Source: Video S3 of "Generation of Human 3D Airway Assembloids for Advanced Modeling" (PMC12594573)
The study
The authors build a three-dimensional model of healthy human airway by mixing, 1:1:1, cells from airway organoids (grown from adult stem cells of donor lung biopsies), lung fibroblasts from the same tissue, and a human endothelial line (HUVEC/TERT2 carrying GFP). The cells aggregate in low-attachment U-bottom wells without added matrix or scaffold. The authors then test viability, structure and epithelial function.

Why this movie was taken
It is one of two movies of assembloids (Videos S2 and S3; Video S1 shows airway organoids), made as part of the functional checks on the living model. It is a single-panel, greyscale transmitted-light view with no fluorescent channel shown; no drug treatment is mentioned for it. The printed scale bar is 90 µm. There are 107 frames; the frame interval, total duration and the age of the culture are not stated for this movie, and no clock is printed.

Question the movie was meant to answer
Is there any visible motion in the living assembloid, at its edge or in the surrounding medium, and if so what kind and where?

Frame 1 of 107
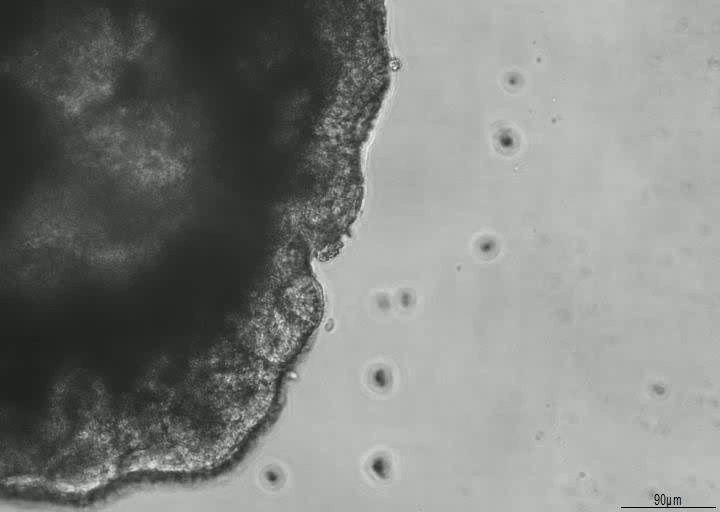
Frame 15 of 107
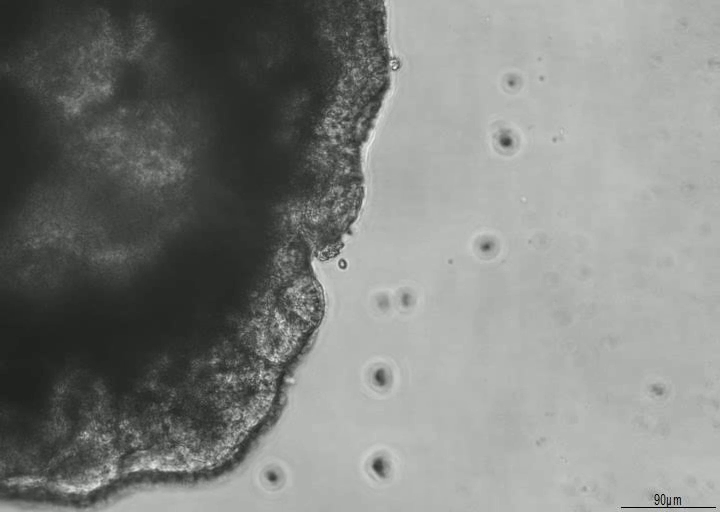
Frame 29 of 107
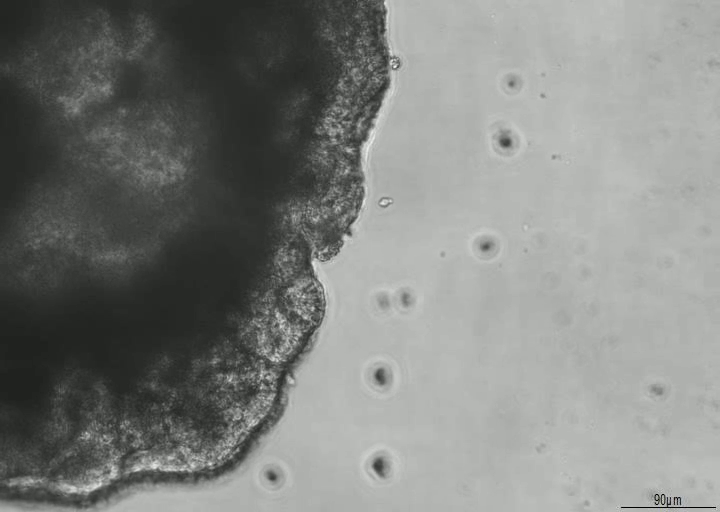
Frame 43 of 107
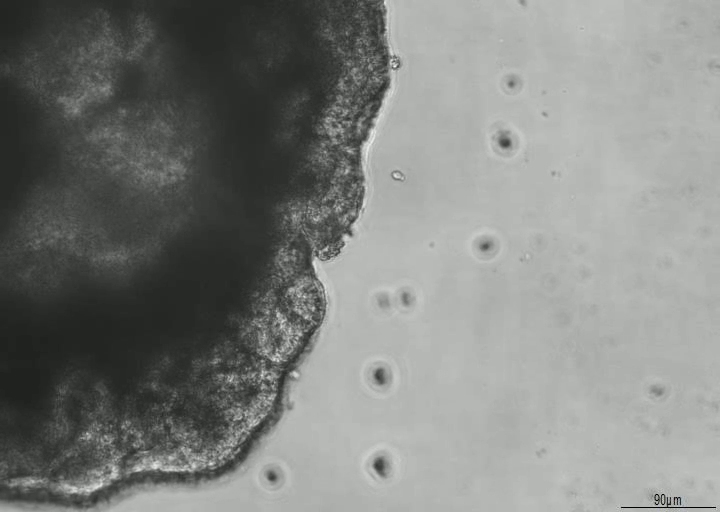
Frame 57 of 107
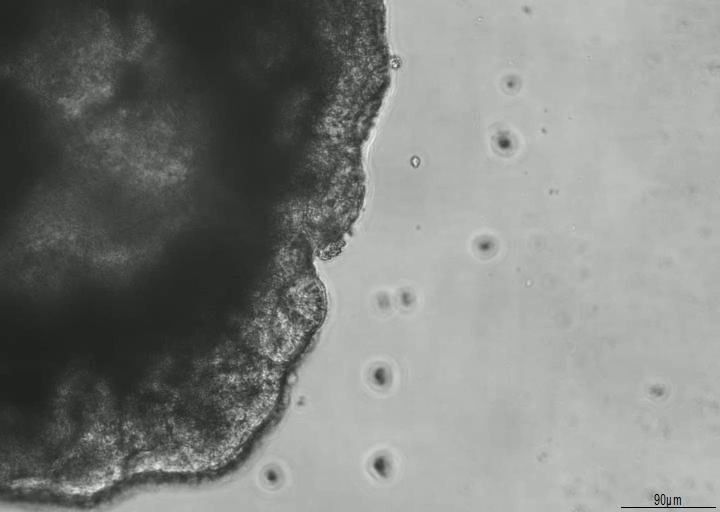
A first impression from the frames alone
A persistent recirculating current that is fastest at the tissue surface. Seen: a tumbling body is carried along the striated lobe, slows at the cleft, speeds up around the lip, then slows and turns outward, and finally edges back. A second particle accelerates toward the far lobe and reaches about 13-15 µm per frame within about 5 µm of the surface (frames 71-73). Particles farther out travel the opposite way throughout. Known: flow past a passive wall is slowest at the wall. Inference: the driver sits on the surface, most simply outward-facing multiciliated cells, so part of this scaffold-free assembloid would be functionally apical-out. Convection is not excluded, because no beat is resolved.

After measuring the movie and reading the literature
Airway assembloid surface drives a looping current
In one movie, three of four debris tracks beside a lab-grown human airway tissue were faster nearer its surface, and debris farther out drifted the opposite way, which is best explained, though not proven, by patches of beating cilia facing outward.

Three tests this claim needs are missing: ciliary arrest, staining of this margin and high-speed imaging of the edge. One test came out against it: in Video S2, 0 of 5 tracks showed a significant gain in speed towards the surface.

Airway epithelium moves fluid only where motile cilia face it. In a solid aggregate grown without matrix, the question is whether the outer face is a working apical face. Debris in Video S3 answers part of this.

Seen: a tumbling body rises along the striated lobe at up to 9.5 µm per frame, slows to about 2 at the cleft, regains about 9 round the lip, then turns outward and edges back. A small particle goes from under 1 to 16 µm per frame about 8 µm from the far lobe. Of four near-surface tracks, three are faster nearer the tissue (rho -0.98, -0.87, -0.72); two of these may be one particle. Within 40 µm, 21 of 21 steps go up; at 130-200 µm, 0 of 224 do.

Against: the fourth track, on the lower flank, is slow at every distance. Within 13 µm no trend was shown, and some steps at 4-7 µm are slower than steps slightly farther out. The two main tracers pass nearly the same place on different headings, so depth, unsteadiness or the body's own motion contributes.

Inferred: the driver sits on or very near the lobes. The tissue surface moves under 0.1 µm per frame, so it is effectively a still wall, and flow driven from elsewhere would not reach 16 µm per frame 8 µm from it. Convection may still feed the far drift.

Untested: that cilia are the cause. No beat was found, but added artificial flicker showed that patchy or weak beating would be missed. The cilia reading rests on the paper, whose SEM shows sparse multiciliated cells on another assembloid's surface and whose text gives ciliated cells in these movies both apical and luminal orientation. The tissue's slow turn, in the same direction as the fluid at this margin, is not what these patches alone would produce.

Novelty is modest. Outward cilia are the authors' own claim. Matrix-free airway organoids with beating outer cilia and flow that falls with height above a ciliated edge are known. I did not find in print the opposing near and far current around a three-lineage airway assembloid. That rests on one movie and four near-surface tracks, so it should not be extended to assembloids in general.

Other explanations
1. Thermal convection or residual swirl (about 8%). For: the far drift weakens somewhat in most tracks; a flat flank track and slower steps at 4-7 µm are what a passive wall could give. Against: it should not reach 16 µm/frame at 8 µm from a nearly still wall while farther fluid moves at 1-2, or differ so much between neighbouring lobes.
2. Self-propulsion (about 5%). For: the body tumbles and could be a shed ciliated cell; its heading differs from the second particle's nearby. Against: an unrelated small particle speeds up near the other lobe, and far particles move coherently. It could still explain part of the body's path.
3. Jet or secretion from an opening at the cleft (about 3%). Against: the cleft is the slow point, and the second particle is drawn towards the surface.
4. Tissue rotation dragging fluid (under 1%). Against: the surface moves at most 0.09 µm/frame.
5. Stage drift, focus or splicing (under 1%). Against: opposite motions in the same frames, nearly stationary sediment. Changing depth does affect projected speeds and distances.

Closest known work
Nearest for the biology: PMC9089294 (opened), matrix-free apical-out airway organoids, nearly all with cilia beating on the outside. Same polarity without matrix; epithelial only, no flow pattern in the passages read.
Nearest for the physics: PMC5510807 (opened), beads beside ciliated nasal edges; speed falls with height above the cilia. Brushed cells, not an assembloid.
PMC12594573 (source, opened): same movie; claims ciliary beating and outward cilia, no flow.
PMC5364668 (opened): nasal spheroids with outward cilia, some beating without rotating.
PMC11714201 (opened): apical-out airway organoids including myofibroblast-like cells; beating analysed rather than flow.
PMC12467051 (opened): biobots moved by exterior cilia; no match for the flow words searched.
PMC10811512 and PMC12779159: abstracts only.
Left as new: an opposing near and far current around one three-lineage airway assembloid, with fast lobes and a slow flank.

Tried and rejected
Beat signal at the rim: none found; injection shows the test is blind to patchy or weak beating. Speed-distance relation in Video S2: 0 of 5 tracks significant. Trend within 13 µm of the wall: none shown. Frame interval from Brownian jitter: estimates from 0.01 to over 1 µm2/frame with unknown particle sizes, so speeds stay per frame. Joining the second particle (lost after f73) to the one leaving near (380,110) at f79-84: plausible, not proven. Drag by tissue rotation: rejected. Automatic short tracks within 2-5 px of the rim ignored as probable texture noise.

